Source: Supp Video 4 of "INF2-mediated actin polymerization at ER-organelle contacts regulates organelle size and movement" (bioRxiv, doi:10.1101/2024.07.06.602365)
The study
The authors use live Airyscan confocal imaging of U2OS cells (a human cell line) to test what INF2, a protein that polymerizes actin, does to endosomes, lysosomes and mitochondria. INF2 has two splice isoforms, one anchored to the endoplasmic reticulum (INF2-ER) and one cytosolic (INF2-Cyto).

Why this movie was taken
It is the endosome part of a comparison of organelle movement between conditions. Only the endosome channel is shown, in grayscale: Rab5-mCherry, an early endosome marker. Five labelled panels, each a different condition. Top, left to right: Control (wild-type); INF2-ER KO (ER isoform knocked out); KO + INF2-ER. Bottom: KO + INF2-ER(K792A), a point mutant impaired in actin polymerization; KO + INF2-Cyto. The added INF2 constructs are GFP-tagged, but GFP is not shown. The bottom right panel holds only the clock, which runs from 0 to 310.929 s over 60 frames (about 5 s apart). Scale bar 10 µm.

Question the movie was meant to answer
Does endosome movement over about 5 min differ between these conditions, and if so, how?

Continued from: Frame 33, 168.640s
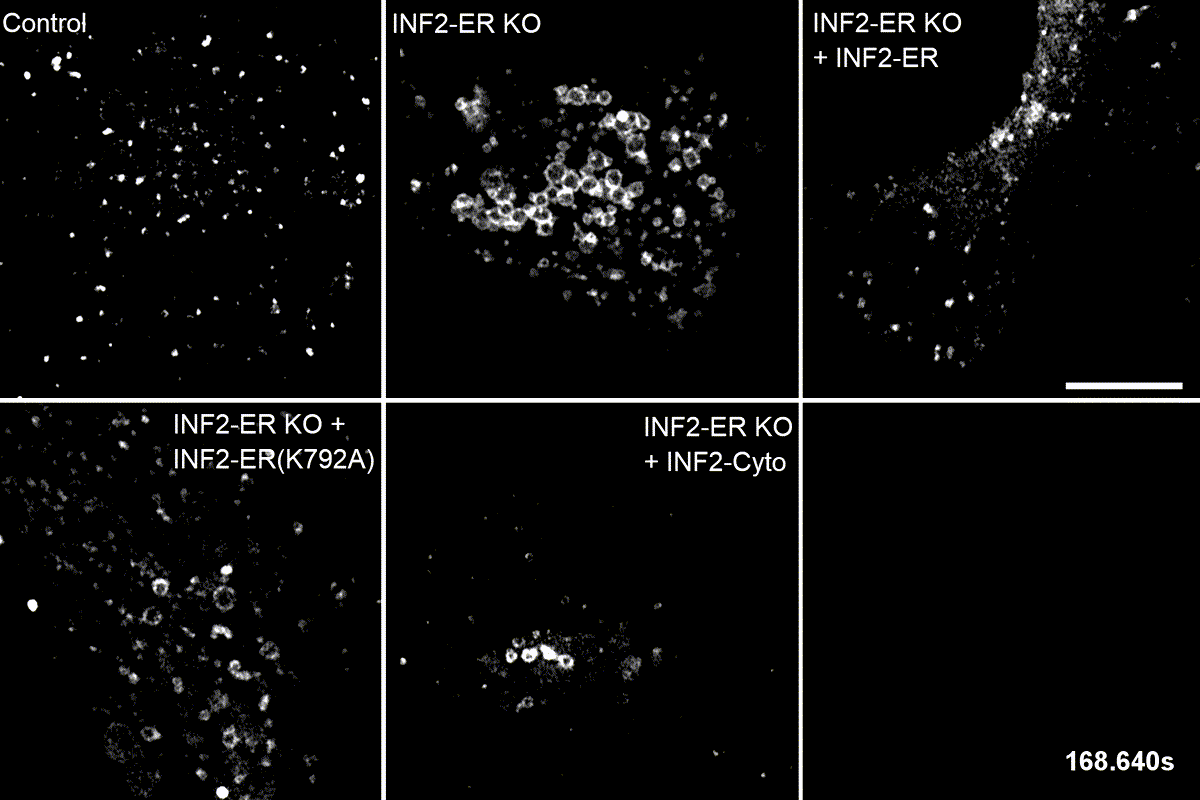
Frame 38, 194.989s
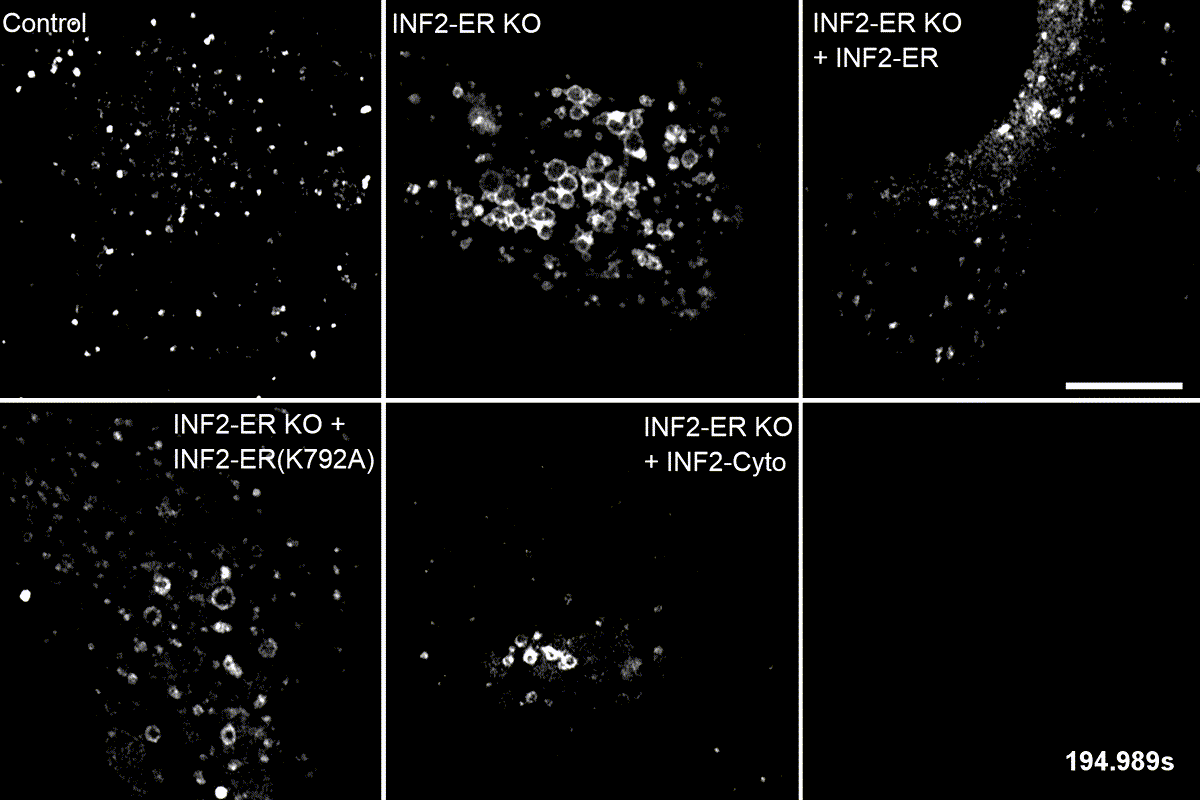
The row of swollen rings at the outer end of the knockout cell folds back into a knot by about 179 s and stays compact at 195 s. Like the edge clump's earlier cycles, this reversal suggests that linked endosomes are stretched and then recoil or are pulled back. Beside it, a large ring outside the band gains a bright Rab5 cap on one face by about 174–179 s and keeps it to 195 s. The cap could be a small endosome docking or a membrane bud gathering Rab5. The large rings of the central band hardly change neighbours; they press together but keep separate outlines, so stable docking still fits better than fusion. The edge clump is now only a haze, probably because it has left focus.

The K792A runner reverses: it moves about 1.3 µm one way by 179 s, then roughly 2.3 µm back by 195 s. Opposing motors could do this, so bidirectional transport apparently persists without normal INF2-ER actin polymerization.

INF2-Cyto's bunch shifts only about 0.5 µm or less, and its ring-shaped members persist, with one more at the end of the bunch now clear. Bright control and rescue endosomes show no clear change in behaviour.

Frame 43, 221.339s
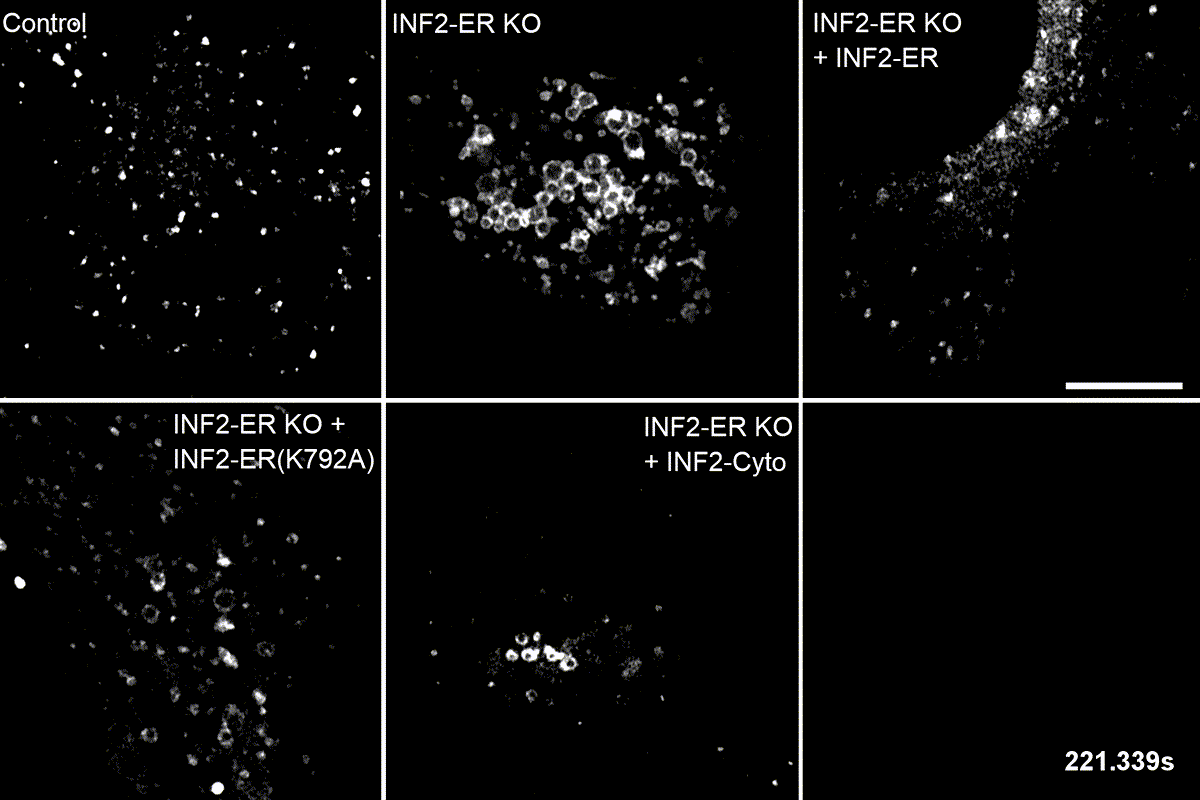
The knockout's edge clump of swollen endosomes stays tethered near its old position. It was a haze at 195 s, but compact, bright Rab5 membrane is back by about 216 s and lengthens toward the cell interior by 221 s. This supports the earlier reading that it had left focus rather than dispersed, and its shape again suggests pulling on linked endosomes. The central band's rings slide closer in places while keeping separate outlines, so prolonged docking without complete fusion still fits. The small group at the band's outer side spreads slightly. Endosomes outside the band typically shift about 0.36 µm in 20 s, against 0.23 µm inside it, as crowding or tethering in the band would predict.

The K792A runner takes only a short hop of about 1 µm. The largest K792A ring stays put but dims, probably by slipping out of focus. INF2-Cyto's bunch remains in place and its members still show dark lumens, strengthening the case for incomplete size rescue in this cell. Control and INF2-ER rescue endosomes remain small, and bright ones mostly shift less than 1 µm.

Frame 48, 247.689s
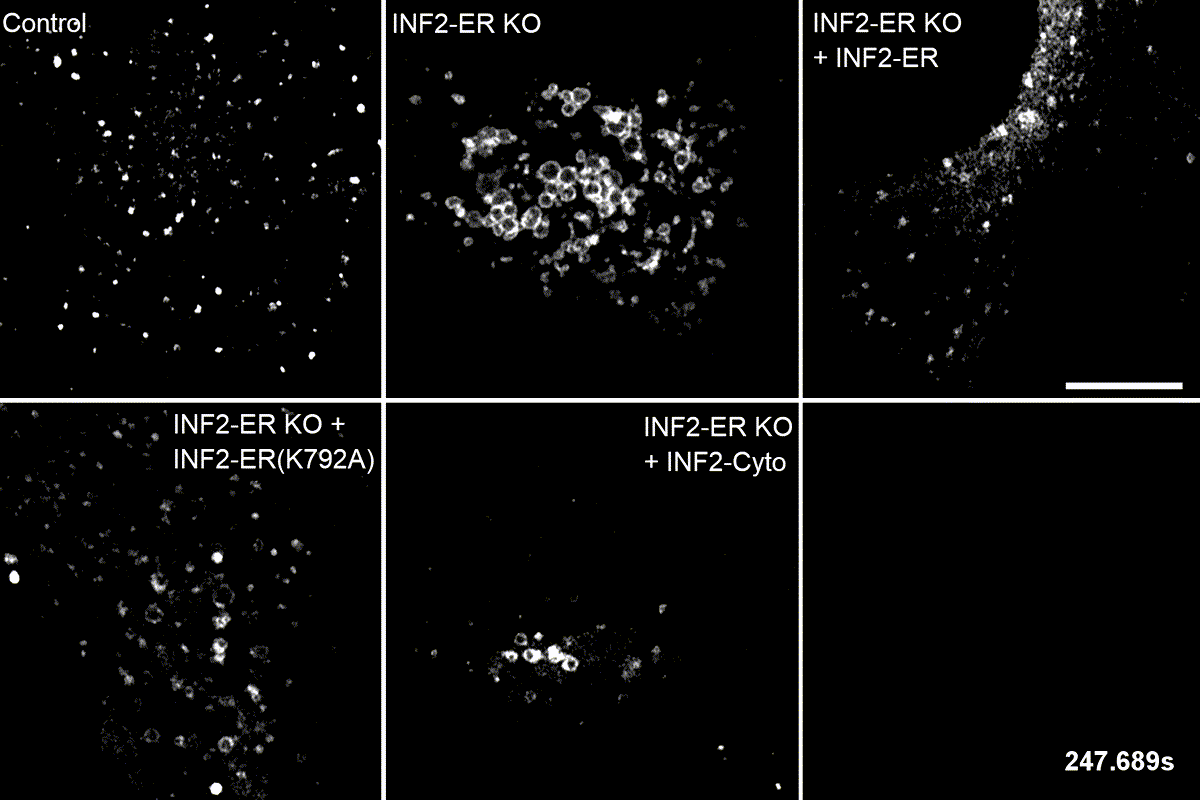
The knockout's swollen endosomes repack without dispersing. At the inner end of the central band, a loose row of rings draws together into a tight knot by about 242 s and stays there at 248 s. A gap opens between this knot and the other large group, so contacts along the band are still reversible. Separate Rab5-coated outlines persist inside the knot, which points to docking rather than complete fusion. The edge clump rounds up by about 232 s, then widens again with several rings visible by 248 s, repeating its tethered stretch-and-gather cycle; part of that blurring may be focus drift.

In K792A, the bright endosome near the field's edge moves less than 1 µm, while a second bright one comes in by about 232 s and stops beside it. They remain distinct through 248 s, so proximity alone has not led to visible fusion.

INF2-Cyto's bright bunch holds its place. Control and INF2-ER rescue endosomes stay small and dispersed, and most bright ones shift only slightly, so endosome size and clustering still separate these fields more clearly than mobility.

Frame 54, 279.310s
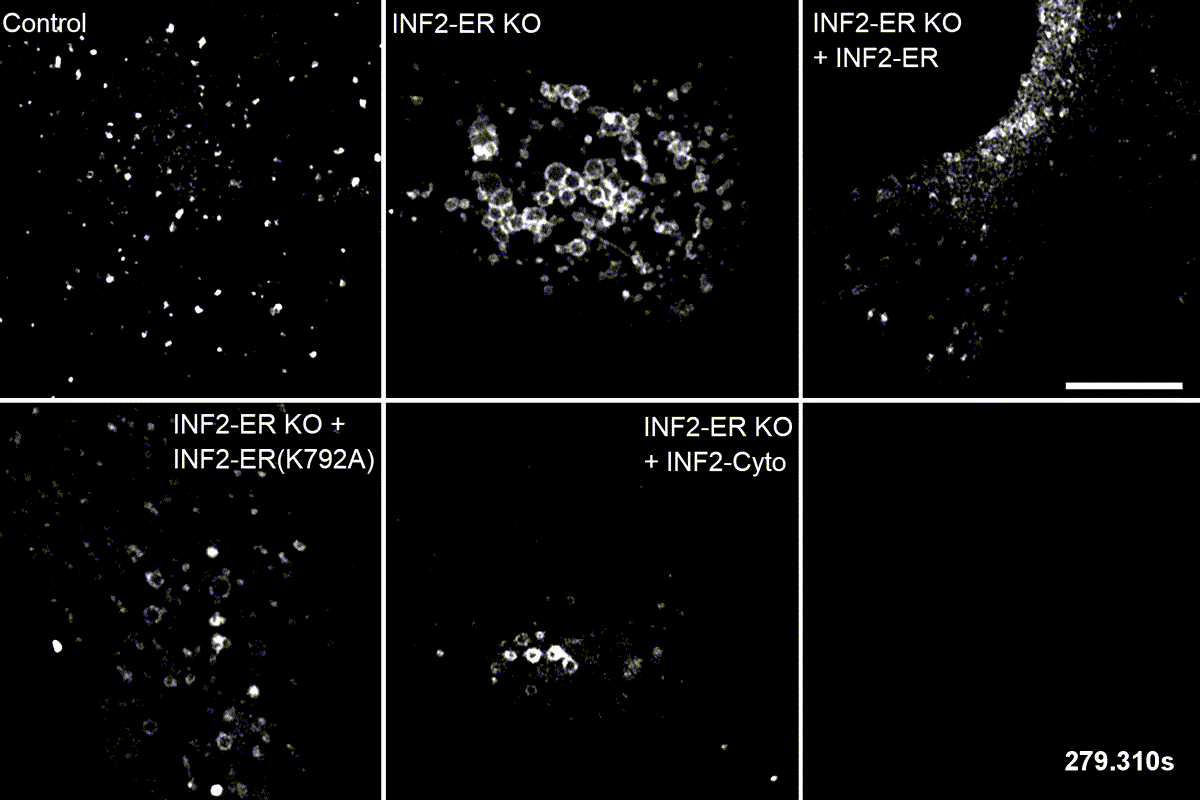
The K792A cell's bright runner makes its fastest run yet. It idles until about 258 s, covers about 7.6 µm toward the large rings by 269 s (about 0.7 µm/s, peaking near 0.9), then parks. This strengthens the case that microtubule motors can drive long runs without INF2-ER's normal actin polymerization, though its cell is still uncertain. Its companion goes the other way: it draws off separately by 258 s and leaves across the field's edge, so the two touched without lasting fusion.

In the knockout, the tight inner knot loosens and its rings spread back toward the other large group, narrowing the gap between them. Contacts remain reversible, and separate outlines argue against complete fusion. The edge clump gathers, then elongates again in place. Below the central band, a thin Rab5-positive thread is about 2 µm long at 274 s and 4 µm at 279 s, ending at a peripheral endosome. It is probably a tubule pulled out by motors. The capped large ring outside the band also starts to draw its cap into a tail by 274–279 s.

In the INF2-Cyto field, two small bright endosomes far from the bunch, perhaps in another cell, approach from about 1.6 µm at 264 s, touch by 269 s and appear as one brighter spot by 279 s, as fusion or very tight docking would give. The ringed bunch stays put, while bright control and rescue endosomes mostly drift slightly.

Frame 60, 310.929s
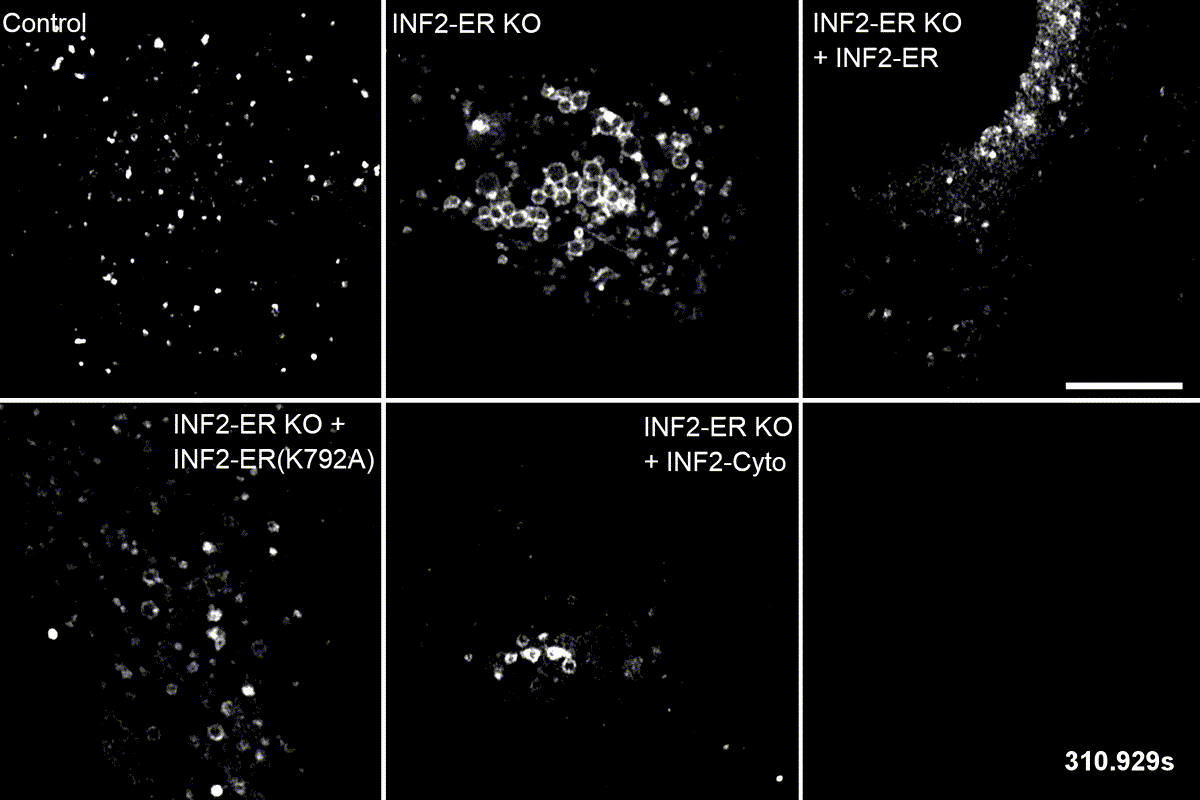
The knockout's swollen endosomes end the movie as they began: large, docked and locally restless. In the central band they loosen slightly into chains of separate rings, with no clear complete fusion or division. The edge clump gathers by about 300 s into a bright, compact core and stays tethered. The thin thread below the band stays in place in every sample to 311 s, about 4 µm long between two endosomes, so it is probably a real, stable tubule without a visible cut. The capped ring outside the band carries a tail about 2.5 µm long at 285 s, which shortens and reappears without clear separation.

Bright K792A endosomes shift about 1 µm or less after one 1.2 µm step. In INF2-Cyto, a small endosome moves roughly 2.4 µm toward the stationary bunch, so transport there is not blocked, and the spot formed by two meeting endosomes stays single. Some rescue endosomes in the crowded region now look larger, possibly ring-shaped, through a focus shift or incomplete rescue. Control endosomes mostly drift.

Over 5 min, the knockout endosomes that can be followed shift somewhat farther than control ones, typically 0.4 against 0.3 µm in 26 s, and about 0.6 µm outside the packed band. Losing INF2-ER therefore goes with swelling, docking and slightly greater mobility in these cells. K792A is about as mobile as the knockout, the INF2-ER rescue lies between, and INF2-Cyto moves least. More cells are needed to make this a difference between genotypes.

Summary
Early endosomes receive internalized membrane, exchange it by Rab5-driven fusion and tubule fission, and move on microtubules with bursts of motor activity. INF2-ER could supply actin at ER contacts to aid fission, to push endosomes or to restrain them. From 0 s, the control's Rab5 endosomes are small and dispersed, whereas the INF2-ER knockout's are swollen rings, about 1–2 µm across, docked in clusters. They remain so through 311 s: neighbours change and gaps open and close, but I saw no clear complete fusion or fission in this cell. The edge clump repeatedly stretches and gathers in place, and endosomes outside the central band move more than those packed in it. Restored INF2-ER goes with mostly small endosomes, though some look larger at 311 s. Rings persist with K792A and are visible with INF2-Cyto from about 68 s, so size rescue looks incomplete there. In K792A, two touching rings become one larger ring between 42 and 53 s, and an elongated body separates into two at about 63–90 s. Transport alternates runs and pauses: the control shows a run of about 3.5 µm between 121 and 132 s, and a bright K792A-field endosome runs before 74 s and again, for about 7.6 µm, at 258–269 s.

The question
In these cells, yes, modestly. Endosomes that can be followed shift farther in the knockout than in the control, typically about 0.4 against 0.3 µm per 26 s. Within the knockout, those in the packed band move about as little as control endosomes (0.3 µm), while those outside it move about 0.6 µm, and larger rings are not slower. So packing, rather than size, goes with confinement, and losing INF2-ER does not slow endosomes. INF2-ER rescue lies between, its range overlapping the knockout; K792A stays near the knockout, and INF2-Cyto is lowest, because most of its tracked endosomes sit in one still bunch. This pattern fits INF2 actin restraining endosomes as well as limiting their size. Limits: one cell per condition, focus drift, rings located less precisely in crowds, and fast small endosomes lost at 5 s intervals.

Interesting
1. More movement with less ER-anchored actin suggests that actin normally holds endosomes while microtubule motors move them. In HeLa cells, latrunculin B gave enlarged early endosomes that moved rapidly in random directions, while nocodazole nearly stopped movement (PMC3098849). Confidence is moderate for the direction here, low for the cause. Test by tracking many cells per genotype with faster imaging, with and without nocodazole, and by measuring ER–endosome contact.

2. Thin Rab5-positive tubules in the knockout last without a visible cut: one at 90–105 s, one at 274–311 s, and a tail on a capped ring from about 279 s. They could be sorting tubules awaiting actin-assisted fission. ER contacts do promote endosomal tubule fission in other cells (PMC5412567). Confidence is low to moderate. Test by imaging SNX1, ER and actin together and measuring tubule lifetime in knockout and rescue cells.

3. Knockout rings stay docked for 5 min without clear fusion, yet K792A shows a candidate fusion in which ring size grew as membrane area would predict. Rings remain with K792A and INF2-Cyto, suggesting that size needs both actin polymerization and ER anchoring. Confidence is low, with one field each and unknown expression. Test with content-mixing assays at matched low Rab5 expression, and by anchoring INF2-Cyto to the ER artificially.

